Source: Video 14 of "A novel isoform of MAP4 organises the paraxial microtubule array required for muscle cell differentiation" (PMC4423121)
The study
The authors examine how microtubules are arranged in differentiating mouse C2C12 muscle cells, and test what oMAP4 does there and, as purified protein, in cell-free assays with microtubules and motors.

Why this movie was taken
It is a cell-free gliding assay, with no cells in view. Full-length Drosophila kinesin-1 is fixed to the glass of a flow chamber, and fluorescent microtubules (pig brain tubulin, labelled with X-rhodamine and Hilyte647) are added with ATP and 80 nM GFP-oMAP4. The motors can push on microtubules that land on the surface. Filaments may be single microtubules or bundles of several. Imaging is by TIRF microscopy. There is one greyscale panel showing microtubules as bright lines; which fluorescent label is displayed is not stated. The printed clock (min:s) runs from 00:00 to 07:27 over 150 frames, so about 3 s per frame. Scale bar 10 µm.

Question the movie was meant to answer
In the presence of oMAP4, how do single microtubules and microtubule bundles behave over time on a surface of active kinesin motors?

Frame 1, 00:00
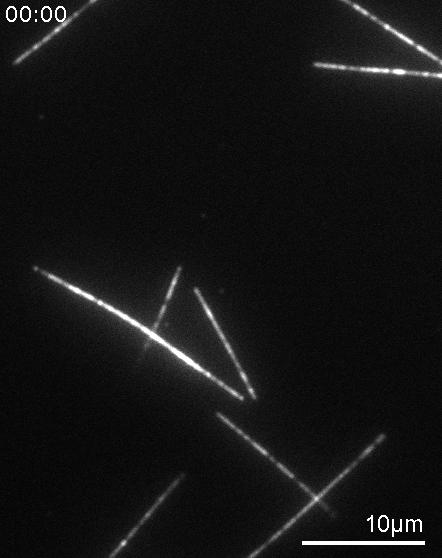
Kinesin-1 motors anchored to the glass hold these microtubules and, using ATP, step toward each filament's plus end. Because the motors cannot move, a free microtubule should be driven minus end first, typically at several hundred nanometres per second in assays without added MAPs. Soluble oMAP4 is the variable: as a microtubule-binding protein it could obstruct the motors or link neighbouring filaments. In a bundle, motors touching parallel microtubules would push them the same way, whereas antiparallel partners would be pushed in opposite directions and would slide apart unless crosslinks resist. The assay asks which of these outcomes prevails.

At the start, well-separated, nearly straight microtubules lie at varied angles, so no common alignment has been imposed. The long central filament, about 20 µm, is probably a bundle: its middle is much brighter than its two tapering ends, as expected if staggered microtubules overlap there. The dimmer, more uniform filaments around it are probably single, their speckles reflecting uneven tubulin labelling. The short microtubule crossing the bundle fades at its far end, which probably rises out of the thin TIRF field and beyond the motors' reach. Polarity is unmarked, so neither the bundle's internal orientation nor any gliding can be judged yet.

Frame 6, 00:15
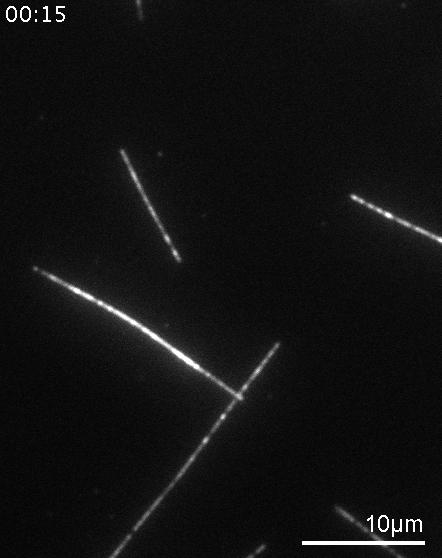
Kinesin-1 is driving the single microtubules fast, so 80 nM oMAP4 does not block the motors here, yet the bundle stays put. The single filament beside the bundle glides about 13 µm in 15 s, roughly 0.85 µm/s, close to the 0.87–0.97 µm/s reported for Drosophila kinesin-1 without added MAPs (PMC3108588), though this movie has no oMAP4-free control. Its neighbours move similarly in different directions, each along its own axis as its polarity dictates. A filament arriving at the right begins gliding within seconds.

The bundle's ends and bright overlap do not shift, so its microtubules neither travel together nor slide apart. Probably antiparallel members are pushed oppositely while oMAP4 crosslinks resist sliding; adhesion to the glass could also explain one immobile bundle.

The short crossing microtubule moves about 2.4 µm toward its faint end by 00:03, then disappears, probably lifted off the motors as it climbed over the bundle. Another passes the bundle's tip: its leading end is dim at 00:12 and bright by 00:15, consistent with motors recapturing it beyond the obstacle.

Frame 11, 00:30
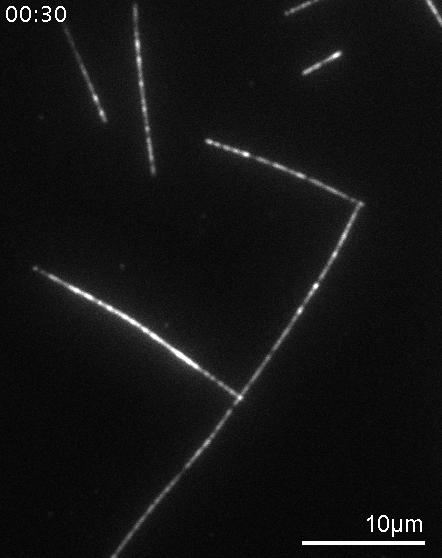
Kinesin-1 keeps driving single microtubules at about 0.85–0.9 µm/s while the bundle, only micrometres away, stays motionless. Scarce ATP or inactive motors therefore cannot explain its arrest. Balanced pushing on crosslinked antiparallel members remains likely, but sticking to the glass is not excluded.

The long filament crossing the bundle's tip runs another 13 µm with no visible slowing or capture, and the tip does not move. oMAP4 probably links filaments poorly at such steep, brief crossings; some other crosslinkers also favour shallow angles. By 00:30 its leading end reaches the tail of a filament gliding across its path, too recently to show whether they bind. Two near-antiparallel singles pass above the bundle about 2 µm apart, so crosslinking was not tested there.

One filament at the upper edge advances about 2 µm by 00:21, then nearly stalls. Local pinning or bundling out of view could explain this. A short microtubule has just appeared nearby, probably landing from solution.

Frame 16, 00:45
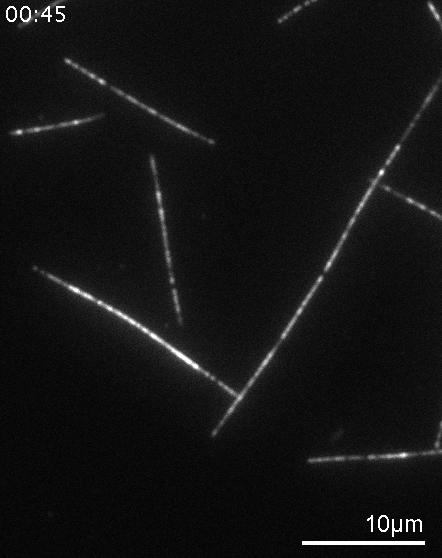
Kinesin-1 carries single microtubules through crossing after crossing at about 0.83–0.9 µm/s, so brief steep contacts do not produce oMAP4 links strong enough to hold them. The contact left open at 00:30 is now resolved: the two filaments have separated by 00:33 without slowing. One of them then crosses another single steeply between 00:36 and about 00:40, and both continue on their own paths. Probably too few oMAP4 molecules can span such a small, short-lived overlap.

The bundle remains fixed even as the long filament keeps sliding across its tip, so neither friction at that crossing nor 45 s of motor activity shifts its members. A single gliding toward it is now only 2–3 µm away.

The short filament seen at 00:30 fades by 00:33 and is gone by 00:36, probably detaching before enough motors engaged it. The stalled filament at the upper edge creeps less than 1 µm, mostly in the last 3 s, suggesting its restraint is imperfect.

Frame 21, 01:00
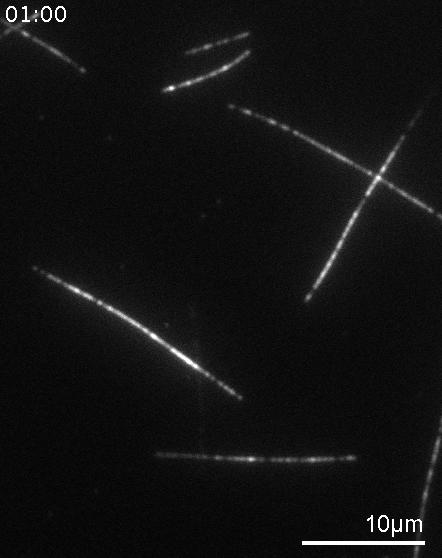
The stationary bundle now acts as a physical obstacle. The single approaching it at roughly 45° makes contact by 00:48 and keeps gliding at about 0.8 µm/s, but its leading end comes out dim on the far side. By 01:00 its still-bright rear, about 7 µm long at 00:57, is gone, leaving only a very faint streak across the bundle. Kinesin probably pushed it up over the bundle until too few motors held it and it lifted out of the TIRF field. oMAP4 neither zippered it into the bundle nor held it at the crossing, and the bundle did not shift.

Other singles cross and separate freely, including an oppositely moving pair at about 40°. A steeper crosser dims at its tip at 00:54, then brightens by 00:57, consistent with recapture by motors.

The stalled filament at the upper edge breaks free unevenly, reaching about 0.9 µm/s in the last 3 s, so its restraint was reversible. What held it remains unknown.

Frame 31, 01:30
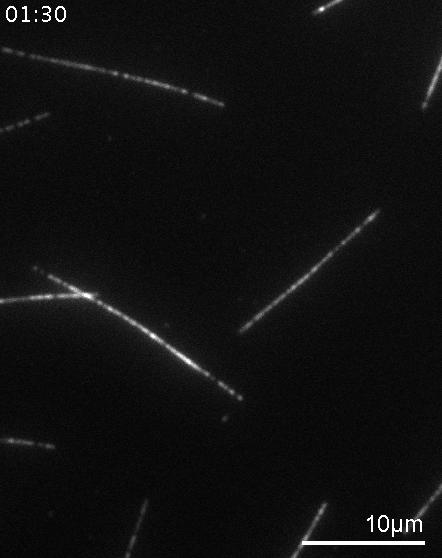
Kinesin-1 keeps the singles gliding at about 0.85 µm/s, and lifting at crossings now looks like a temporary loss of surface contact. The single lost over the bundle at 01:00 was probably not fully released. By 01:03 a filament again spans the bundle at a changed angle, its rear bright and its front dim. It fades out by 01:09, touches down beyond the bundle from 01:12 and is bright and gliding away by 01:18. Its length is then about 14 µm, matching the lost single, so it is probably the same microtubule, carried over and recaptured.

A second case enters from the right. From 01:09 to 01:15 its front is faint where it meets a steep single. It then swings about 40° onto a new heading and is bright along its whole length by 01:30. Motors probably recaptured its loose leading end wherever thermal motion carried it. Other singles meet and part freely, so oMAP4 still shows no lasting capture.

The bundle remains fixed after 90 s. A new single has just reached it at about 30°, its tip slightly beyond: a shallower test of crosslinking, still unresolved.

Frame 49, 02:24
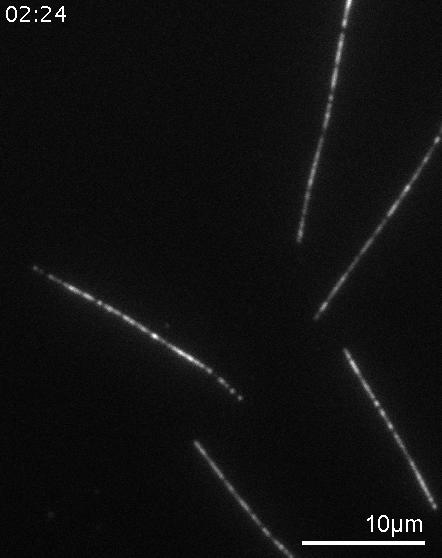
Kinesin-1 also carries singles through the shallower test left open at 01:30, so oMAP4 did not trap a filament meeting the bundle at about 30–35°. That single spans the bundle at 01:39, is free by 01:48 and keeps to about 0.8–0.9 µm/s. A second, steeper single crosses from the other side and has cleared the bundle by 01:57, at similar speed. Both stay visible throughout, so lifting out of the TIRF field is not inevitable at the bundle. Each overlap probably offers too few oMAP4 binding sites to resist many motors.

The bundle's ends stay fixed at 02:24 despite these crossings. A slight bow just inside its right-hand tip is too small and recent to interpret. Its continued arrest still fits opposed pushing on crosslinked antiparallel members, though attachment to the glass remains possible.

Newly arrived singles glide at about 0.8 µm/s. Two converge at about 25° and have not yet touched, so a long, nearly parallel overlap is still untested.

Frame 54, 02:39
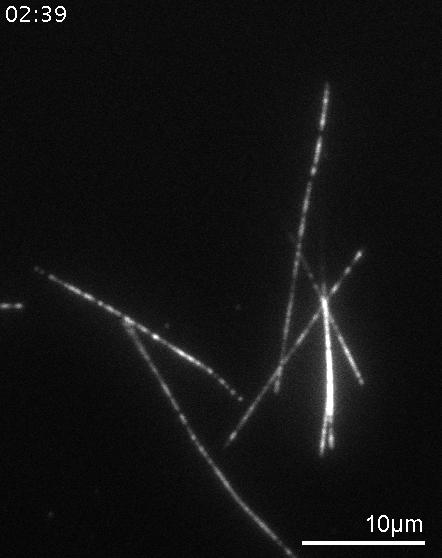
A much brighter bundle has now landed from solution, giving a second test of whether kinesin-1 can move crosslinked microtubules. One end glows faintly at 02:33 and sharpens by 02:36. By 02:39 about 10 µm lies brightly on the surface, its far end still faint and probably unsettled. Two prongs extend from the bright shaft, so it contains at least two offset microtubules and probably more. They arrived already joined, so this bundle was not built by gliding singles here; oMAP4 probably assembled it in solution. The pronged end has barely moved since landing, but too few motors may be engaged to call it arrested.

The two singles converging at about 25° touched at 02:36. By 02:39 one tip has passed roughly 2 µm beyond the other without visible alignment, while singles still glide at about 0.8 µm/s. Another crosser dims ahead of its crossing, probably lifting again.

The original bundle stays fixed and its slight bow does not grow. A long single has just touched it at about 30°.

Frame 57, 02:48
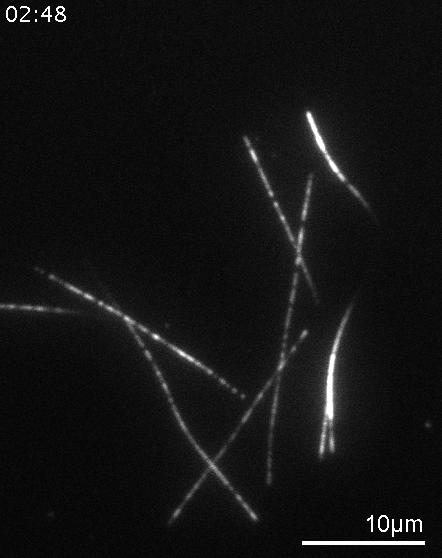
Kinesin-1 now moves part of the new bundle, so being bundled does not by itself stop the motors. A second bright stretch lands by 02:42, joined by a faint line to the pronged part; the two are probably ends of one roughly 30 µm bundle with its middle above the TIRF field. The 10 µm described earlier was therefore probably only its first landed portion. The upper end barely moves until 02:45, then advances about 2.3 µm in 3 s toward the nearly fixed pronged end. Both raised portions curve the same way, suggesting that the slack is buckling between them. Antiparallel members could resist at the pronged end, but local pinning would do the same.

The two singles that met at about 25° keep sliding at roughly 0.85 µm/s, their tips diverging. One also clears the bundle's upper stretch at about 20°, so oMAP4 again fails to capture it. The earlier crosser's dim front is bright again by 02:48, consistent with recapture by motors. The original bundle remains fixed as the long single's faint tip extends beyond it.

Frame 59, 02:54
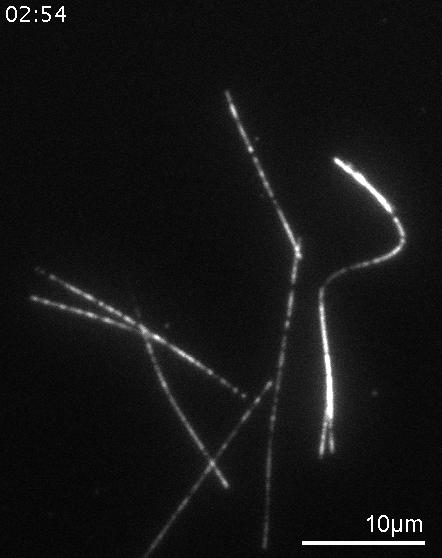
Kinesin-1 is now buckling the new bundle, pushing one end toward another that does not yield. The upper end advances about 4.5 µm in 6 s, roughly the speed of a single, while the pronged end stays fixed. The raised middle settles onto the surface as an S-shaped bend, confirming one continuous bundle about 30 µm long. This middle is much dimmer than either end, so it probably contains fewer microtubules, making it easier to bend. The bright segments stay joined to it, as expected if oMAP4 crosslinks hold against the motors, but whether the pronged end is held by opposed motors or pinned to the glass is still unclear.

Singles continue at about 0.65–0.9 µm/s, and the converging pair slides on until only its rear ends overlap. The long single crossing the original bundle slows to about 0.6 µm/s, its front still dim, probably from lifting. Another single meets that bundle at about 15°, a shallower crosslinking test not yet resolved; the bundle itself remains fixed.

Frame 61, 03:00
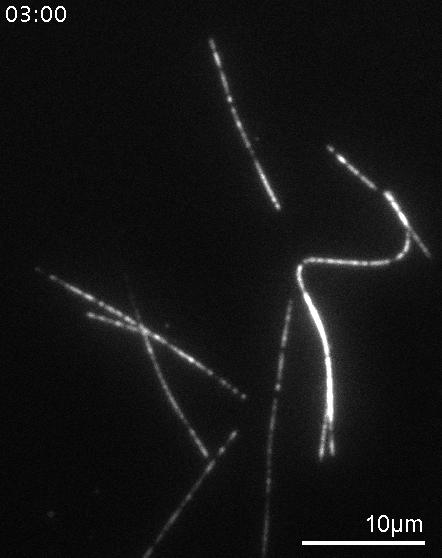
Kinesin-1 is now pulling the new bundle's upper end apart, so its crosslinks do not hold all members together as the last note suggested. By 02:57 a filament about 5 µm long peels out of the bright stretch. It creeps slightly backward while the rest advances at about 0.85 µm/s, and by 03:00 the two are separate. That direction suggests an antiparallel member, slowed by oMAP4 links or few motors. Ahead, another member leaves the bend and extends straight at about 0.8 µm/s, probably because motors drive it along its own axis.

The pronged end still does not move, so continued pushing tightens the S-bend and now bows the bright lower stretch too. Opposed motors or pinning could anchor it.

The converging singles have parted uncaptured. At the original, still-fixed bundle, the single arriving at about 15° keeps sliding at 0.8 µm/s, but no separate front emerges beyond it: alignment or lifting are both possible. The long crosser slows to about 0.5 µm/s, its front still dim.

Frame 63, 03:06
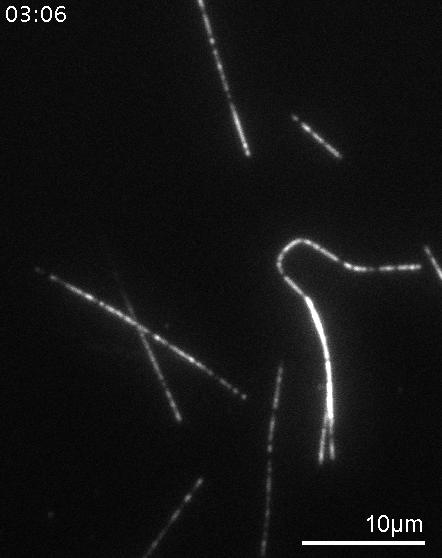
Kinesin-1 has now dismantled the new bundle's upper end, because oMAP4 crosslinks in this thin overlap probably cannot withstand the motors. The 5 µm filament that peeled out leaves backward at about 0.65 µm/s, while a straight one glides off the opposite way at about 0.9 µm/s. Their active, opposite travel strengthens the case that antiparallel microtubules were bundled together. The "member ahead" of the last note was probably this straight filament's front.

The remaining strand, about as dim as a single, loses its side support: its freed end swings and the right-hand bend straightens, probably by elastic recoil. Its speckles still advance at roughly 0.7–0.8 µm/s toward the bright pronged bundle, feeding a growing loop. Both prong tips creep only about 0.3 µm in 6 s, away from the strand and together, so the thicker part is barely pushed along. It stays together, from many crosslinks or attachment to the glass.

The original bundle stays fixed. The 15° single vanishes by 03:03, before its tail should have reached the bundle, favouring lifting over alignment. The long crosser continues at about 0.6 µm/s.

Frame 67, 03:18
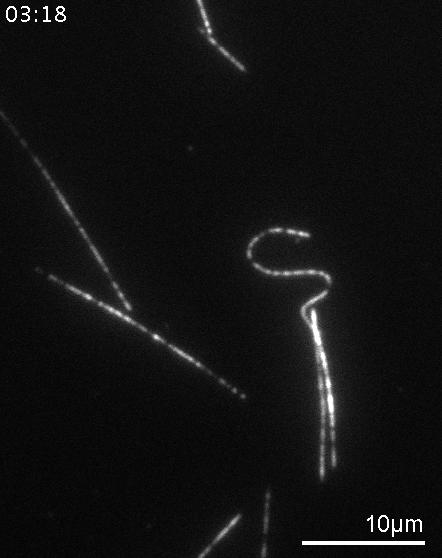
Kinesin-1 now overcomes the pronged bundle that had been the nearly immovable anchor. The strand's free end follows at about 0.8–0.9 µm/s while its front is resisted, so motors fold it first into a loop and, from 03:12, into ever tighter bends just above the bundle. Both prong tips creep forward together, about 0.3–0.4 µm by 03:15. Then the left one advances another 0.9 µm in 3 s and the bundle splits along most of its length, while the right-hand one gains about 0.4 µm. Probably one microtubule is being driven out along its own axis as its oMAP4 links yield, so the pronged end is not rigidly pinned. Which prong, if either, holds the strand's trapped front cannot yet be told.

The long crosser speeds up from about 0.65 to 0.9 µm/s, its front reappears by 03:15 and it clears the original bundle, so its slowing was temporary, consistent with lifting. That bundle, displaced only about 0.15 µm along its axis while the crosser lay over it, starts to return as the crosser leaves, which hints that it is held elastically rather than stuck rigidly. Two singles have just met at the upper edge, outcome unresolved.

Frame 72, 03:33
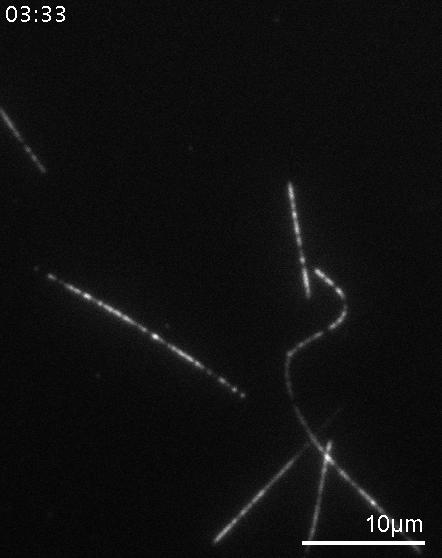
Kinesin-1 finishes dismantling the new bundle, showing that it held antiparallel microtubules under opposed pushing. One filament, about 9 µm long, slides upward while another, about 14 µm, slides downward; the left prong was the downward filament's front. Their bright overlap shrinks to roughly 3 µm at 03:24, and by 03:27 they are separate. The upward filament accelerates from about 0.2 to 0.6, then 0.85 µm/s, and the downward one also reaches about 0.6 µm/s. Fewer oMAP4 crosslinks resisting as overlap is lost would explain this, so glass attachment is not needed to explain the earlier resistance.

The looped strand's front swings out of the right prong by 03:24 and glides off at about 0.8 µm/s. Its escape removes another opposed partner at the same moment, so overlap loss may not be the only cause of the speeding up. With its front released, the strand's bends open, while its middle fades and partly returns, probably lifting and resettling.

The upper-edge singles part uncaptured. A newcomer's front dims crossing the strand, consistent with lifting. The original bundle is back in its place and otherwise fixed: stronger crosslinking could explain this, but adhesion is still possible.

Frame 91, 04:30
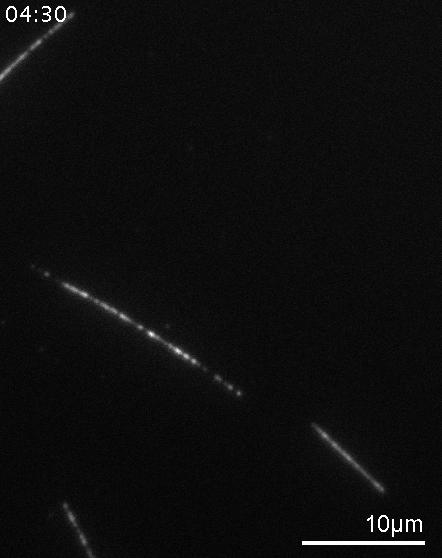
The microtubules freed from the new bundle now glide off as ordinary singles, showing that its arrest came from the links between filaments and left no lasting damage. The upward and downward filaments leave at about 0.75–0.9 µm/s. The curved strand, whose front is no longer blocked, loses its bends by 03:51 as its rear follows the front: kinesin buckled it only while that front was resisted.

The newcomer's dim front is bright by 03:39, so motors probably recaptured it, and it clears the strand at about 0.9 µm/s without capture. Later singles glide at 0.7–0.9 µm/s, so ATP and motors remain effective.

The original bundle outlasts all of this, its members neither separating nor sliding visibly apart. Late in the interval both its ends and its bright spots shift about 0.3 µm the same way, most of it between 04:24 and 04:27, while nearby surface specks stay put. This hints that the whole bundle crept slightly, as a small imbalance between opposed motors could cause, and argues weakly against rigid attachment to the glass.

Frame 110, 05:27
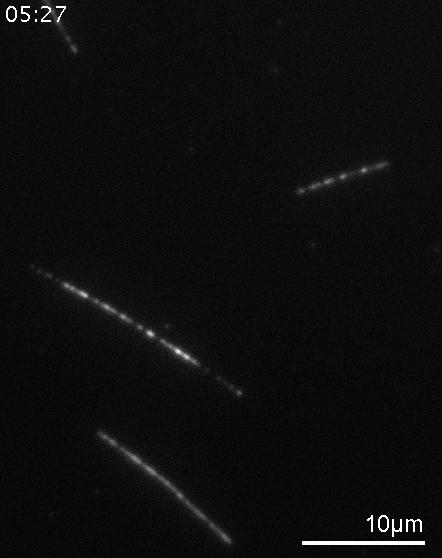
Kinesin-1 drives two singles up over the stationary bundle until they lose the surface, so lifting rather than capture again decides steep encounters. A 17 µm single meets it at about 75° by 05:09 and a 13 µm one at about 65°. Their rears keep advancing at roughly 0.9 µm/s, so oMAP4 adds no measurable drag, but their fronts are only faint streaks beyond the bundle at 05:18. By 05:27 neither is visible, and whether they detached or hang above the TIRF field is unclear.

Where singles meet each other, they part: the 17 µm filament crosses another at about 50° and both keep speed. That other single had slowed to about 0.55 µm/s while rounding the bundle's tip, nearly 3 µm clear of it, so local variation in motors or surface is likelier than bundle crosslinks.

The bundle's ends show no net shift since 04:30. The slight creep noted then did not continue, so it is weak evidence against adhesion; balanced, crosslinked opposition also remains possible.

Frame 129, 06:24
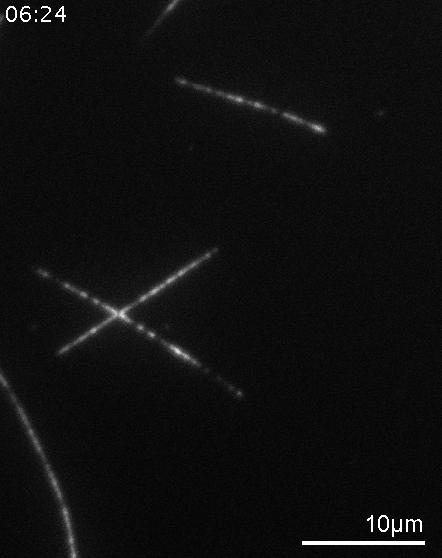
Kinesin-1 again outmatches any oMAP4 links at steep encounters. A 15.5 µm single meets the bundle at about 65° by 06:06. Its body bows while its rear is still pushed forward and only a faint front shows beyond the bundle at 06:15. By 06:21 it is straight and bright on both sides, so motors probably recaptured its front. It slows to about 0.5 µm/s during the crossing but is not held. Another single, crossing a neighbour, fades to a streak by 06:15 and was probably lifted out of the TIRF field.

A filament also lands from solution beside the bundle. It is absent at 05:36 and at 05:39 lies at about 40° with its rear at the bundle. It glides away at about 0.83 µm/s, almost out of the field by 05:54, so even this contact left no tether.

The short single slows to about 0.3–0.4 µm/s while alone, then recovers to 0.8 and clears the bundle's tip. Others reach 0.9 µm/s, so this slowing reflects local motors or surface, not ATP depletion.

The bundle stays fixed despite these crossings. Faint changes at its left tip are too small to show sliding, so crosslinked opposition and adhesion both remain possible.

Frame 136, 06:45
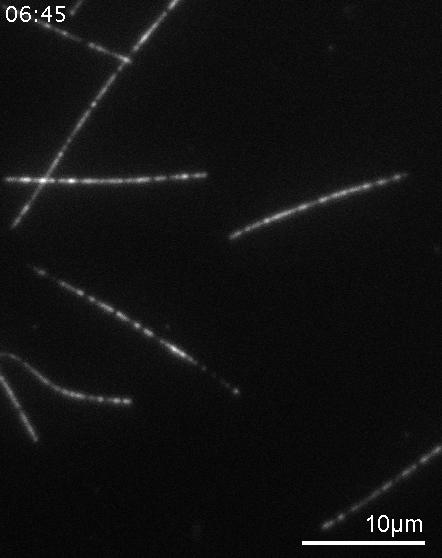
Kinesin-1 frees the single that had slowed at the bundle. It moves at about 0.6 µm/s to 06:27, regains 0.8–0.9 µm/s as its tail slides across, and has cleared by 06:36. Recovery on leaving suggests the contact itself caused the drag, through weak oMAP4 links or fewer engaged motors while the filament was raised.

Other steep crossings still do not trap singles. A long one's front dims where it meets another, is bright again by 06:36, then crosses a third at about 0.8 µm/s.

A newcomer crossing a departing single behaves differently. Its front slows from 0.8 to about 0.3 µm/s by 06:45, several micrometres from the bundle, while its body bows sideways about 2 µm. Probably its rear is pushed against a locally resisted front; brief crosslinks to the departing single could also drag it.

The whole bundle, tips and middle together, steps about 0.3 µm along its axis between 06:27 and 06:33, just as the crossing single's tail slides off, then halts. Losing that contact may have briefly tipped the balance of forces on it. This argues weakly against rigid adhesion, and again there is no clear sliding.

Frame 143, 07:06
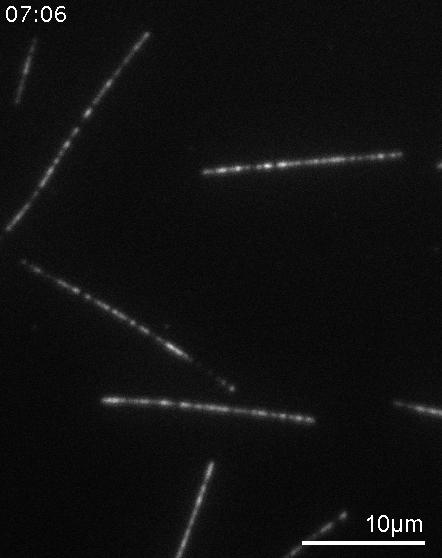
Kinesin-1 pulls the bowed newcomer free once the departing single leaves. Its front creeps at about 0.4 µm/s until 06:48, while the bow persists in the direction the departing filament is travelling. By 06:51 the bow has recoiled and the front moves at 0.7 µm/s, then about 0.9 by 07:06. This timing favours weak oMAP4 links between the two over local resistance at the front alone, but release of a stuck front would look similar.

Other singles, including the pair crossing steeply near the upper left, part uncaptured at about 0.75–0.85 µm/s. The newcomer passes nearly 2 µm from the bundle without touching it. An oppositely moving single now approaches at a shallow angle, still several micrometres away.

From 06:48 the bundle creeps again, about 0.35 µm as a unit against fixed specks, further weakening rigid adhesion. Its leading faint tip moves with it, gaining no more than about 0.1 µm on the rest, but becomes almost three times brighter. A raised end is therefore probably settling onto the surface, rather than one member sliding outward.

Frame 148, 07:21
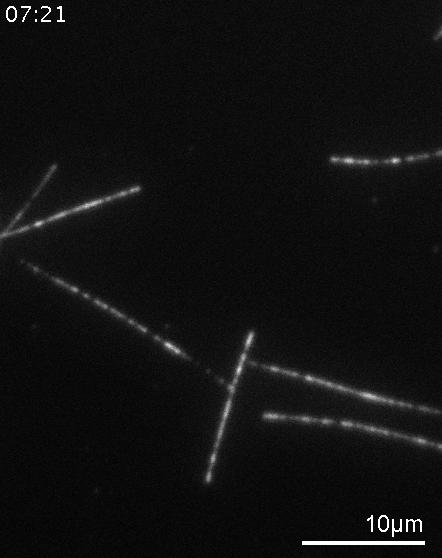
Kinesin-1 keeps driving singles through steep crossings while the bundle barely moves, so any oMAP4 links at such small contacts remain too weak or brief to hold. A 13 µm single meets the departing former newcomer at about 80° by 07:12, then the bundle's faint tip at about 75° by 07:15. Its front stays dim until 07:18 and is bright by 07:21, consistent with lifting and recapture. It slows from about 0.8 to 0.6 µm/s, but the departing single holds 0.87 µm/s throughout. That asymmetry suggests the riding filament loses motor contacts, though drag from the bundle tip is also possible.

A filament entering at the left edge likewise regains a dim front by 07:15 and glides at about 0.85 µm/s.

The bundle creeps only another 0.15 µm or so against fixed specks. Its right-hand tip keeps pace with the bright stretch until the crosser covers it at 07:15, so nothing shows its members sliding apart. The oppositely moving single now meets the steep crosser just short of the bundle, so its shallow-angle test remains unresolved.

